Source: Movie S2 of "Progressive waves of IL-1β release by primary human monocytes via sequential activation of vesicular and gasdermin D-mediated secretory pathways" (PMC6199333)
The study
The authors take monocytes from human blood, stimulate them with one Toll-like receptor agonist (LPS, for TLR4) or with three together (LPS, R848 and zymosan, "LRZ"), and compare how IL-1β is released and what happens to the cells.

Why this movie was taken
It is part of a set of live recordings of monocytes given LRZ, LPS alone or medium only; this one is the LPS-alone condition. The cells are from healthy donors, adherent on glass coverslips, at 37 °C. It is a single panel in greyscale that looks like transmitted light, with no fluorescent marker. The methods give one image every 3 min for up to 6 h with a 63× lens; no clock is printed, so the exact time window of these 41 frames is not known. The scale bar is probably 5 µm, as in the matching figure. The paper does not name the ring-like objects between the cells.

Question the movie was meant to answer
Does the morphology of monocytes change during stimulation with LPS alone, and if so how and when?

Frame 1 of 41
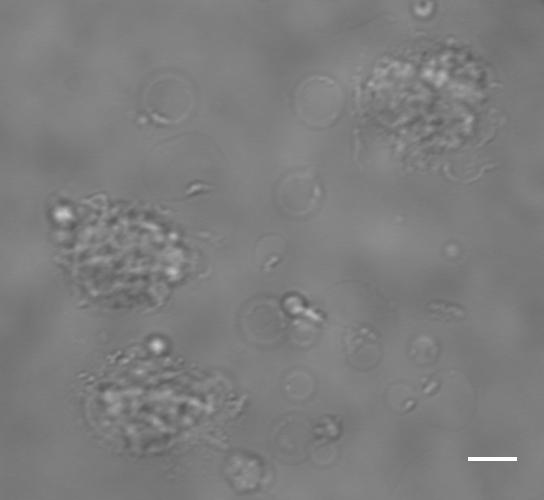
Three human monocytes sit attached to glass, each about 12-15 µm across if the bar is 5 µm, in medium containing LPS. From other work, LPS passed by CD14 to TLR4-MD-2 activates NF-κB, and the monocyte builds up pro-IL-1β, which lacks a secretion signal. Caspase-1 must cleave it, and mature IL-1β then leaves through gasdermin D pores, by other unconventional routes, or when the cell bursts. Human monocytes can release IL-1β after LPS alone without lysing, so the test is whether these cells keep their shape or show signs of death: swelling, membrane ballooning, and loss of cytoplasmic texture.

At this point all three look intact. Their cytoplasm is packed with granules and vesicles, the source of the contrast, and their margins carry short folds and thin fringes, as expected of adherent cells with an active actin cortex. No cell is ballooned or emptied. The round refractile bodies touching the two neighbouring cells could be blebs, debris or attached particles; one frame cannot say. The pale rings between the monocytes, many near 5 µm, are probably red-cell ghosts or spread platelets left from the blood preparation. Because they are already present, they cannot be counted as products of death seen here. Time since LPS addition is unknown.

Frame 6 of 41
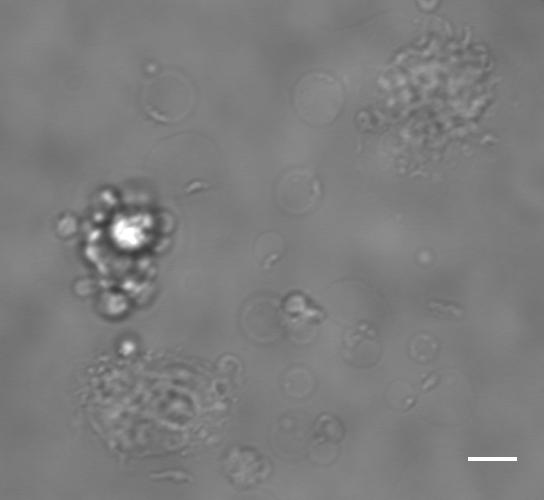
One of the three monocytes, the middle one, has started to die, and its shape changes look like apoptosis rather than lytic death. It first withdraws its folds and fringes, leaving a smooth, smaller oval (frame 3). By frame 4 it bears rounded blebs, which multiply and change position by frame 5, and by frame 6 it has shrunk to a compact, highly refractile mass ringed by blebs. That is about 9 min if frames are 3 min apart. In other cells, caspase-3 cleaves ROCK1, and the resulting actomyosin contraction tears cortex from membrane and drives such blebbing. Pyroptosis would more typically give swelling and a flat, emptied cell; here contrast rises, suggesting condensed contents. Without a caspase or membrane-integrity marker this remains probable.

The other two monocytes stay spread, granular and ruffling; the lower one looks flatter, with an internal ring that may be nucleus or vacuole. Sharing the same LPS, they show this death is not uniform; spontaneous apoptosis or light damage could also explain it.

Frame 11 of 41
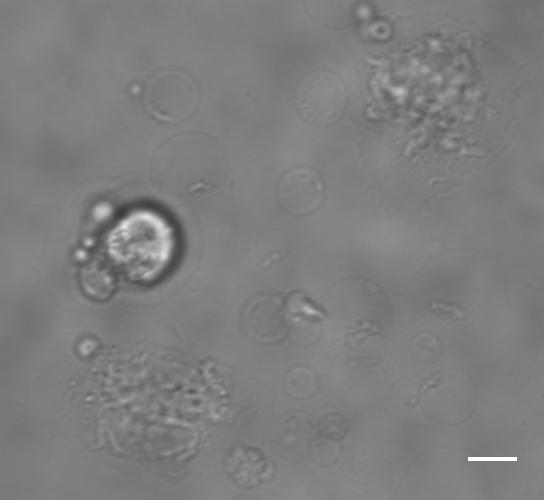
The middle monocyte keeps contracting and consolidates into one rounded, refractile body. It is drawn into a tapered mass with blebs crowded on one side (frame 7), bulges broadly (frame 8), rounds up (frame 9), turns angular with larger lobes (frame 10), and ends as a sphere about 7-8 µm across with a few blebs gathered on the opposite side. The blebs' relocation between frames suggests that actomyosin is still working, so the cell probably still has ATP. Its retained contrast argues against wholesale loss of contents, though small pores would not show. This fits the execution phase of apoptosis, but vigorous blebbing in a detaching, living cell is not excluded. The faint outer rings are probably diffraction from a taller cell, not a ballooned membrane.

The two neighbours stay spread and granular, with shifting folds. In the lower one, a smooth oval outline now lies near the edge, probably nucleus or a large vacuole. Neither shows spreading death.

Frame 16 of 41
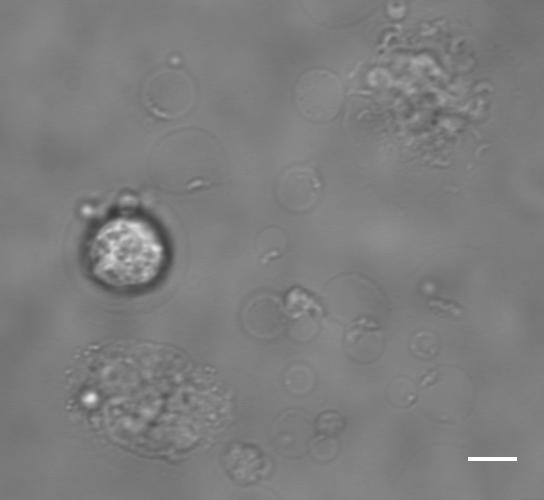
The middle monocyte passes from vigorous blebbing to a quieter, rounded state. The large lobe still bulging from it in frame 11 is pressed against the body by frame 12 and indistinguishable from it by frame 13, probably retracted by cortical actomyosin, though it could have swung out of view. Thereafter the cell stays a dense, granular sphere about 8 µm across, with only a few small blebs shifting along one side. It neither swells nor empties over these roughly 15 min, which still fits apoptosis better than lysis, but no membrane-integrity marker confirms it.

The lower monocyte appears to be handling the refractile particle at its margin: the particle moves inward by about 5-6 µm, mostly after frame 13, and now lies within the cell's outline. Rearward actin flow along the upper surface or phagocytosis could do this; whether it is internalised cannot be told. The upper monocyte keeps remodelling its folds, now thick and curled, as in active ruffling. Both neighbours therefore remain motile and intact.

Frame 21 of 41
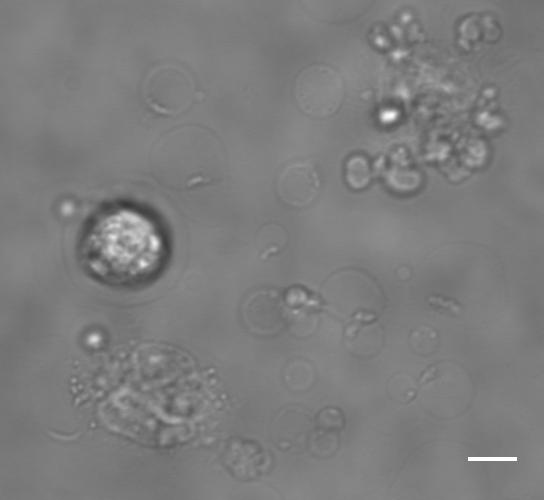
The upper monocyte now starts what is probably the same death programme, some 45 min after the middle one if frames are 3 min apart. The first sign may be a smooth body of about 3 µm that appears just beyond its lower margin at frame 17, though it could be a passing particle. The curled folds become finer by frame 18 and largely give way to rounded lobes in frame 19. Blebs ring its margin in frame 20, and by frame 21 they are clusters of bodies up to 3-4 µm around a thinner, less distinct centre. Fast blebbing after loss of ruffles fits caspase-driven actomyosin contraction, but the cell has not rounded into a dense body, so a lytic component is not excluded.

The middle monocyte stays a dense, granular sphere with few blebs, without swelling or emptying. The lower one remains spread and granular, and brief curved folds just outside its granular body suggest a thin, ruffling lamella. Its refractile particle moves to the margin and lies beyond it by frame 21, so the earlier suggestion of phagocytosis is weakened: it was probably carried on the surface.

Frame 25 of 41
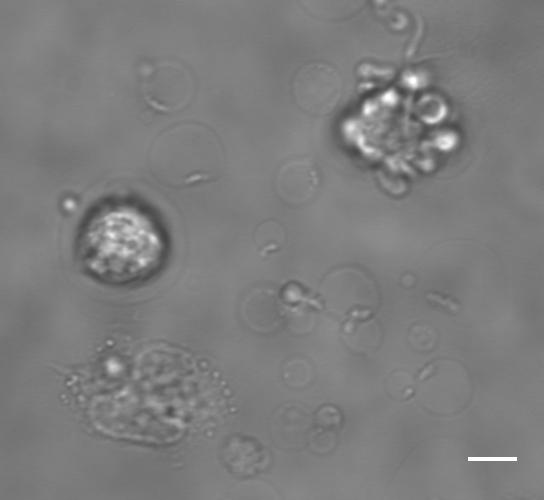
The upper monocyte now contracts strongly, following the middle cell's route to probable apoptosis. Its spread ring of blebs, about 17-18 µm across, pulls in to a refractile cluster of about 12 µm by frame 23, or 6 min at 3-min intervals. Contraction then slows while blebs keep swelling, retracting and changing position through frame 25, so the cortex is probably still contractile. The thin centre of frame 21 has become a dense, granular body, which weakens the lytic reading, although small pores would not show.

By frame 23 a beaded strand also leads away from this cell, and by frame 25 the beads lie farther out beside a thin thread. In other work, primary human monocytes dying spontaneously form beaded apoptopodia whose beads shed as vesicles [PMC4490561]; a stretched retraction fibre is an alternative. Two linked round bodies already rested near this margin before the cell blebbed, so some beads may be attached particles rather than new protrusions.

The middle monocyte remains a dense sphere. The lower one stays spread and granular, with small dots along its margin; its refractile particle returns within the outline by frame 22 and stays there, so uptake is possible again.

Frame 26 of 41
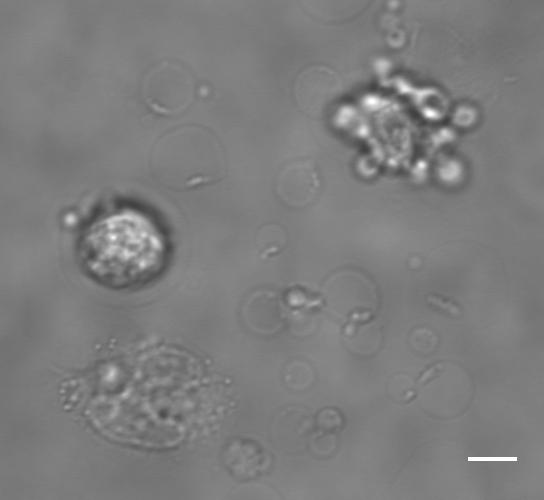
The upper monocyte is now probably starting to fragment, beyond simply blebbing. Within one frame, or 3 min at the stated interval, its granular core narrows from roughly 8 to 5-6 µm. Several lobes of about 2-3 µm stand farther out as separate, rounded spheres, so the whole cluster widens to about 15 µm. A strand joins two of the lobes along one side. Continued actomyosin contraction probably squeezes cytoplasm into the lobes and thins their necks, the step that in other dying cells yields apoptotic bodies. None is clearly seen to detach, and a change in focus or rotation could exaggerate the separation. The lobes stay refractile, so the cell has not emptied as a lysed one would.

The middle monocyte remains a dense sphere with a few small blebs. The lower one stays spread and granular, its particle still within the outline. The small dots around its margin persist, and may be retraction-fibre remnants or vesicles.

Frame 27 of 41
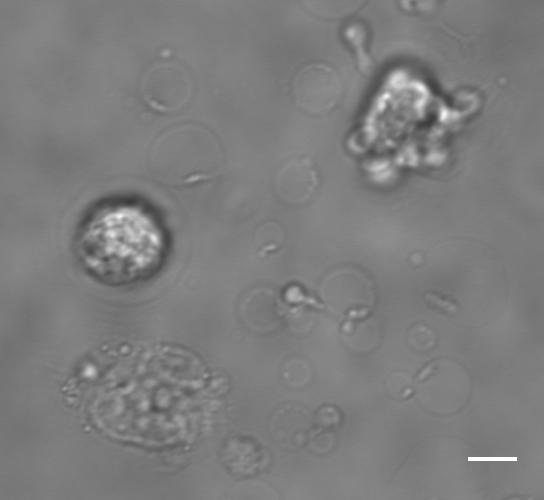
The upper monocyte draws most of its scattered lobes back against its body, so the fragmentation I suggested at frame 26 was premature. Over one frame its granular core broadens again to about 7-8 µm, and lobes that stood apart now crowd along its lower side. One ring-like lobe still projects on a short stalk. Lobes that regroup this fast are probably still attached and pulled by a contractile cortex, although rotation of a loosely attached cell could contribute. The core keeps its granular contrast, which again argues against emptying. A club-shaped body with a tail tapering toward the cell now lies off its upper flank, possibly a stretched lobe, a retracting apoptopodium or a freed fragment; no connection is resolved. The chain of beads persists as well, farther from the cell and shifted sideways by about 2 µm, so it is a separate structure that probably swings on a tether or drifts.

The middle monocyte loses its last obvious bleb from view, by retraction, shedding or rotation, and remains a dense sphere. The lower one stays spread and granular; its particle shifts about 2 µm outward toward the margin, again favouring surface transport over settled uptake.

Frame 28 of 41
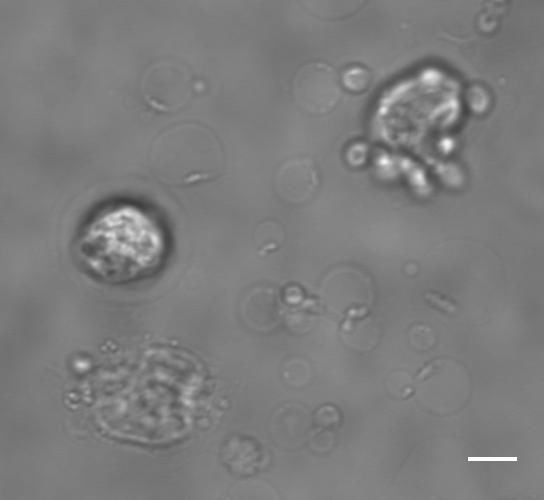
The upper monocyte's blebs now round up around a broadening body, and it may be releasing its first fragment. Its granular core relaxes from about 7-8 to roughly 9 µm across in one frame, so contraction is not a one-way squeeze; cortical tension probably rises and falls, although rotation or flattening could add to the change. The stalked lobe becomes a smooth oval against the cell's flank, its stalk no longer visible. Others line the lower side, one still joined by a fine thread. The club-shaped body's place is taken by a sphere of about 3 µm, nearer the cell but with a clear gap. If it is the same body, its lost tail favours a freed, resealed fragment, though a thin tether could escape detection. Core and fragments keep their contrast, again arguing against emptying.

The middle monocyte remains a dense sphere. The lower one stays spread and granular; its particle slips outside the main outline again, and small vesicle-like bodies cluster at its margin, too few and too small to call blebbing.

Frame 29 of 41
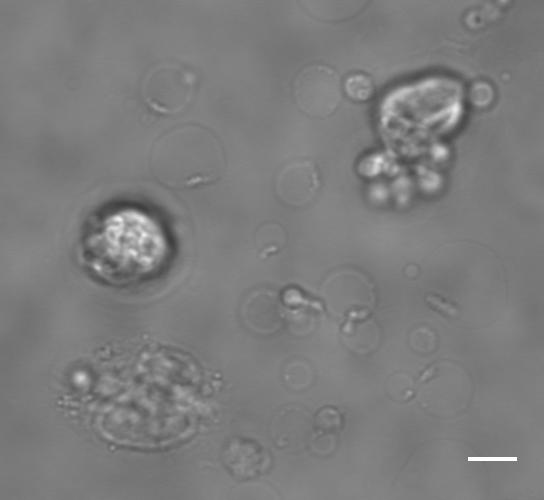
The upper monocyte now sorts itself into two regions, a smooth body and a crowd of blebs at one pole. In one frame the bright bleb on its upper edge disappears, the separate lobe at its lower flank apparently joins the others, and five or so rounded lobes gather below a tapering, granular neck. Uneven cortical tension probably drives this, with blebs retracting where actomyosin re-forms and cytoplasm pushed out where the cortex is weaker; rotation of a loosely held cell could also bring them together. Inside, a smoother zone lies opposite the granules, perhaps the nucleus or a vacuole. The body keeps its width of about 9 µm and its contrast, so it is not emptying.

The 3 µm sphere nearby stays apart and granular, supporting a released fragment with contents. The flank oval rounds into a similar sphere, possibly pinching off.

The middle monocyte stays dense, but its granular mass now draws away from one side, leaving a darker, lobed border there, so its contents have begun to shift. The lower one stays spread; its particle moves only about 1 µm along the margin, consistent with surface transport, among fine dots that shift but do not become large blebs.

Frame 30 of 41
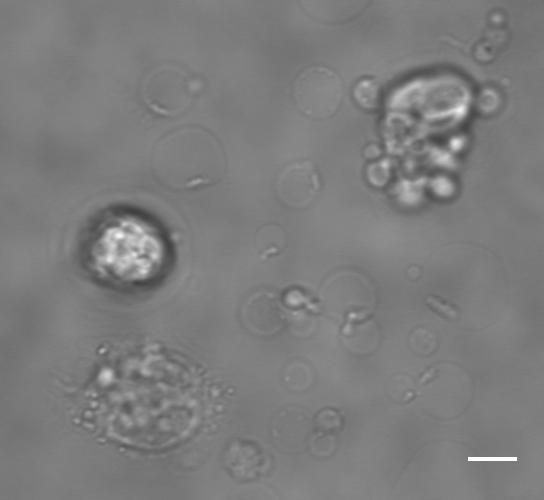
The upper monocyte keeps redistributing its contents between compartments rather than breaking apart. A smooth oval zone, perhaps nucleus or vacuole, now stands out in its body beside a separate granular lobe, and the lower blebs regroup with new sizes and positions, so the cortex is probably still contractile. The roughly 3 µm spheres on its two flanks both shift about 1 µm in step with the body while the neighbouring rings barely move. They are therefore probably still tethered or adhering, which weakens my suggestion that one had been freed. Farther out, a chain of three beads moves about 3-4 µm toward the cell in unchanged order, as linked vesicles would, possibly from an apoptopodium.

The middle monocyte ends its quiet phase: after many frames in place it shifts by nearly 1 µm and its granule pattern is largely replaced, while its diameter stays near 8 µm. It may be rolling on weakened adhesions, or contracting again inside; it does not swell.

The lower monocyte's refractile particle moves about 2.5 µm back inside the outline, again fitting surface transport. Small round bodies line more of its margin and fine fibres extend beyond, so its edge may be retracting, though focus has also shifted and no large blebs appear.

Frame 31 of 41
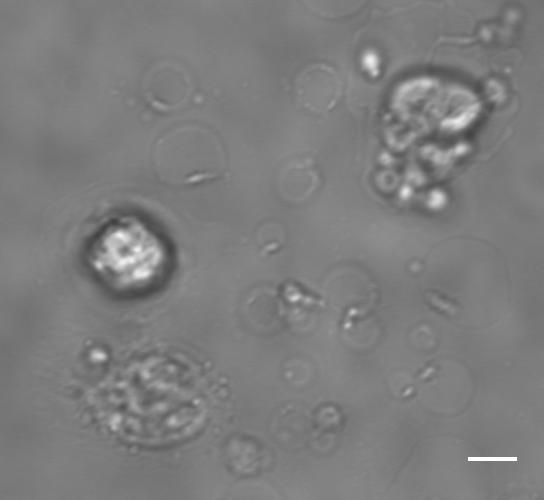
The upper monocyte is still blebbing, and a very thin, wavy outline now shows around it. This spans about 17 µm, close to the cell's spread width before it contracted, and lies mostly beyond the upper and right flanks. It is probably membrane or retraction fibres left on the glass, made visible by a focus change that also sharpens neighbouring rings. A thin ballooned membrane, as in lysis, is the alternative, but the core stays granular and refractile, so wholesale emptying is not supported.

The sphere on one flank is replaced by a bright, budded body about 3 µm farther along, with a clear gap. If it is the same body, release is likelier again; the opposite sphere stays against the cell. A fine thread now reaches the bead chain, supporting a tethered apoptopodium or retraction fibre.

The middle monocyte moves nearly another 1 µm toward the lower cell, its outline turns angular, and its fine granules are replaced by coarser bright clumps. Rolling or a late contraction would both do this; focus may exaggerate the clumping but not the displacement. It remains dense and about 8 µm across. The lower one stays spread and granular, and its particle moves about 2 µm outside the outline. Its marginal bodies look fewer, so the edge retraction I suggested is not strengthened.

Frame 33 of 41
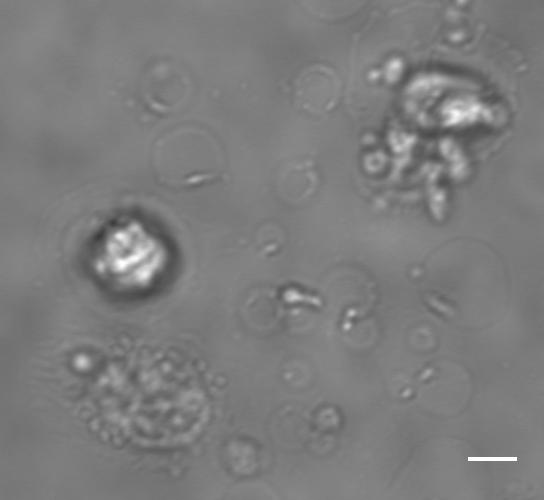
The upper monocyte is now stretching its blebs into fingers as well as inflating and retracting them. The lower lobes are still round at frame 32, but one frame later several are replaced by elongated, granular projections up to about 5-6 µm long. Traction on adherent or tethered lobes could draw them out, as could apoptopodium-like extension; aligned blebs are an alternative. Inside the body, a dense, granular mass separates from a paler crescent and then extends toward the flank sphere, which now abuts it. This could be a condensing nucleus or regrouped cytoplasm.

The budded body returns about 2.5 µm to the cell's edge, so its release is again doubtful. The bead chain swings several micrometres and turns, probably around a tether.

The lower monocyte carries more spheres of roughly 1 µm along its margin through both frames, reviving possible edge retraction or early blebbing, although its centre stays spread and focus has shifted. The middle one remains dense.

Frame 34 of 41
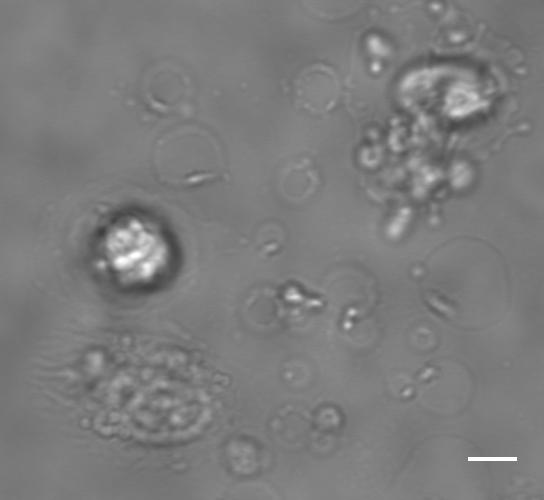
The upper monocyte is now dispersing its fingers into separate-looking compartments, which revives the idea of fragmentation. Within one frame the long projections are replaced by a granular cluster, a sphere of about 3 µm and a rod-like body of about 3.5 µm beyond them, with no resolved bridge to the rod. Stretched lobes probably pinched or beaded as tension rose along their necks, although regrouping and rotation could look the same, and earlier separations reversed. A fine thread ending in a bead now projects from the opposite flank, consistent with an apoptopodium or retraction fibre. The budded body moves about 2.5 µm outward again, so it is probably tethered. The main body keeps its dense mass and pale crescent, against wholesale emptying.

The lower monocyte shows longer fibres on one side and its marginal spheres persist, which fits local edge retraction, though its footprint barely changes. Its particle moves about 1.5 µm inward, and dims, perhaps by leaving focus. The middle cell remains a dense sphere.

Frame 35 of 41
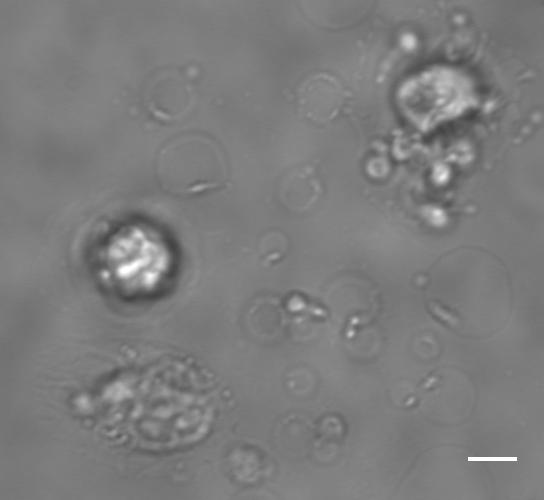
The upper monocyte is rearranging again, with its body tightening while its lower lobes separate into distinct compartments. In one frame, the body's flank nearest the thread draws in by about 2 µm, and its dense mass gives way to granular material around a darker zone. A condensing nucleus should not disperse this fast, so I now favour regrouped cytoplasm or rotation. The tangled cluster below thins into rounded bodies of about 2-3 µm. The rod is replaced by a shorter, bright body about 3-4 µm to the side, so a loose tether is likelier than settled detachment. Where one bead ended the thread, three now lie in line, consistent with a beading apoptopodium, although no link is resolved. The core stays refractile, against emptying.

The lower monocyte now begins to retract: the flank that carries the fibres draws in by about 1.5-2 µm relative to the neighbouring rings and gains a dark, refractile border, as a thickening edge would. Focus may sharpen this border but would not move it. A bright body lies inside its outline and another outside, so the particle cannot be followed with confidence. The middle cell remains a dense sphere.

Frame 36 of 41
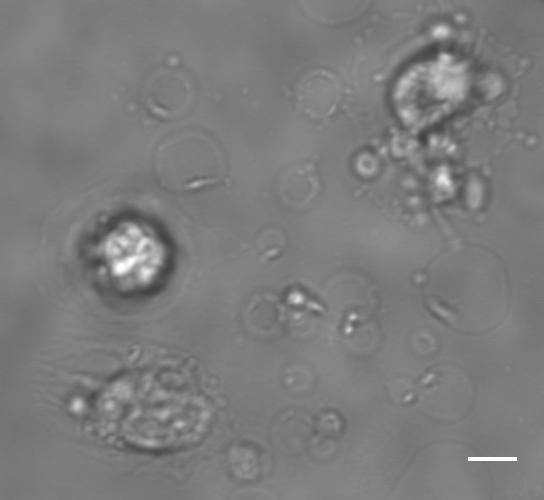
The upper monocyte is still pushing out new blebs late in its probable apoptosis, so its cortex is probably still under actomyosin pressure rather than spent. In one frame, a rounded, granular lobe of about 3 µm appears on the flank where the small beads lay, while the body bulges about 1.5 µm on its upper side. The darker zone inside persists among granules, and the contents stay refractile, against emptying. Below, the outlying bright body is gone from its place; an elongated body of about 3.5 µm now lies beside the cluster, and a straight thread of about 4-5 µm runs outward to a small bead. If the bright body was drawn back, this thread could be its tether, which would strengthen the tethered reading; a newly extended apoptopodium or an exposed retraction fibre is also possible.

The lower monocyte keeps its granular centre and footprint, with fibres and a thin veil beyond it clearer, partly through focus. One bright particle sits just outside its margin. The middle cell remains a dense sphere.

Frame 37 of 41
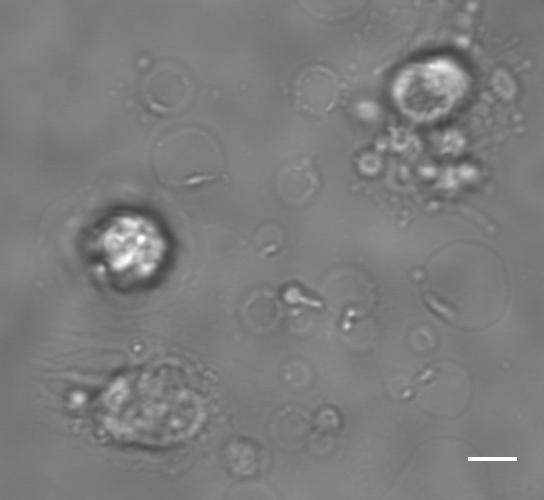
The upper monocyte pulls its main body into a smoother, tighter oval while its outlying lobes keep rearranging, so its cortex is probably still contracting. In one frame the upper bulge of frame 36 is gone, the body shortens by roughly 1-1.5 µm, and granules lie inside a bright, even rim, a refractile state that again argues against emptying. The flank lobe now stands about 1.5 µm farther out, flatter and paler with a visible gap. It may be pinching off or spreading on the glass, but earlier gaps closed. Below, the elongated body is replaced by a row of rounded lobes closer to the cell, and the beaded thread lies at a new angle, as a flexible tether would; a fixed retraction fibre is less likely if it is the same thread.

The lower monocyte stays spread and granular. A small sphere lies just beyond its upper edge, where a ring-like body sat before, so shedding is unproven. The middle cell remains dense, with one small bleb clearer.

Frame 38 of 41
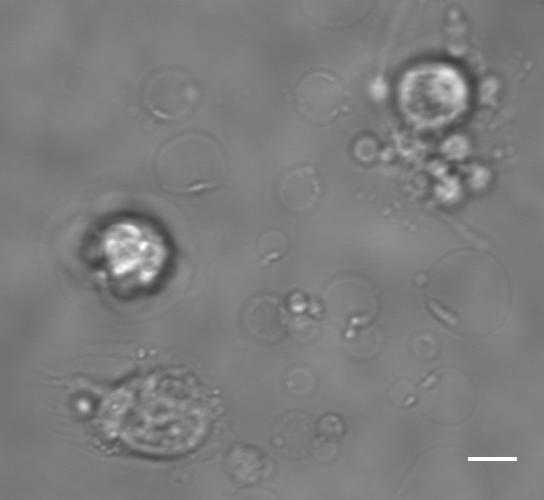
The upper monocyte rounds its main body further and pulls its lobes into fuller spheres, as expected if cortical tension and membrane resealing favour compact shapes late in probable apoptosis. The oval of frame 37 becomes nearly circular, about 7 µm across, with its bright rim and granular contents kept, so it is still not emptying. Below it, the row of lobes is replaced by three rounded bodies of 2.5-3 µm. The paler flank lobe lies about 1.5-2 µm closer to the body, so the pinching-off or spreading I suggested at frame 37 is not supported; it is probably still attached. On the opposite flank, the bright body shifts about 3 µm relative to the neighbouring rings, and a fine thread now runs outward from it, probably an apoptopodium or retraction fibre acting as a tether.

The lower monocyte stays spread, with an internal oval outline clearer, partly through focus. Its particle stays just outside the margin, beside a thin veil. The middle cell remains a dense sphere.

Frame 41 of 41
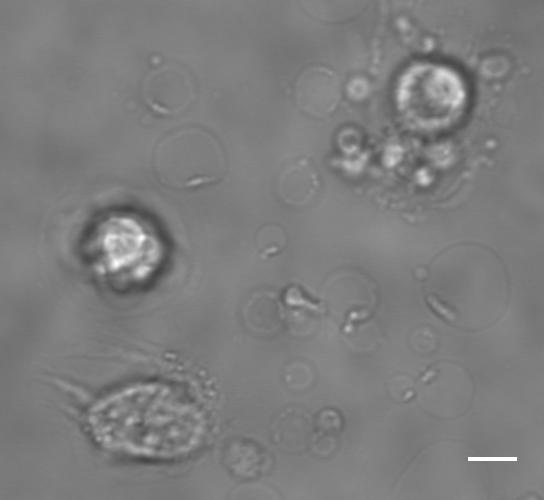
The lower monocyte pulls in its upper margin further. Over about 9 min at 3-min intervals, that edge withdraws roughly 1-2 µm relative to the neighbouring rings, to about 3 µm from its spread position at frame 34 on the fibre-bearing side. It leaves small beads along its old border, while fibres splay from a tapered end. Actomyosin is probably pulling the cell body off its adhesions, leaving retraction fibres. The smoother oval recalls the middle cell just before blebbing, but with no large blebs, ordinary polarisation is equally possible. Its refractile particle leaves the margin by frame 39, so stable uptake is unlikely.

The upper monocyte keeps a round body of about 7 µm with an eccentric granular mass, while its lobes regroup. The pale flank lobe ends farther out with a gap, so detachment is again possible. Curved strands below are probably membrane left on the glass.

The middle cell stays dense. Under LPS alone, two of three cells contracted and blebbed asynchronously, without clear lysis. Three cells cannot show that LPS caused it, and IL-1β release is not visible.

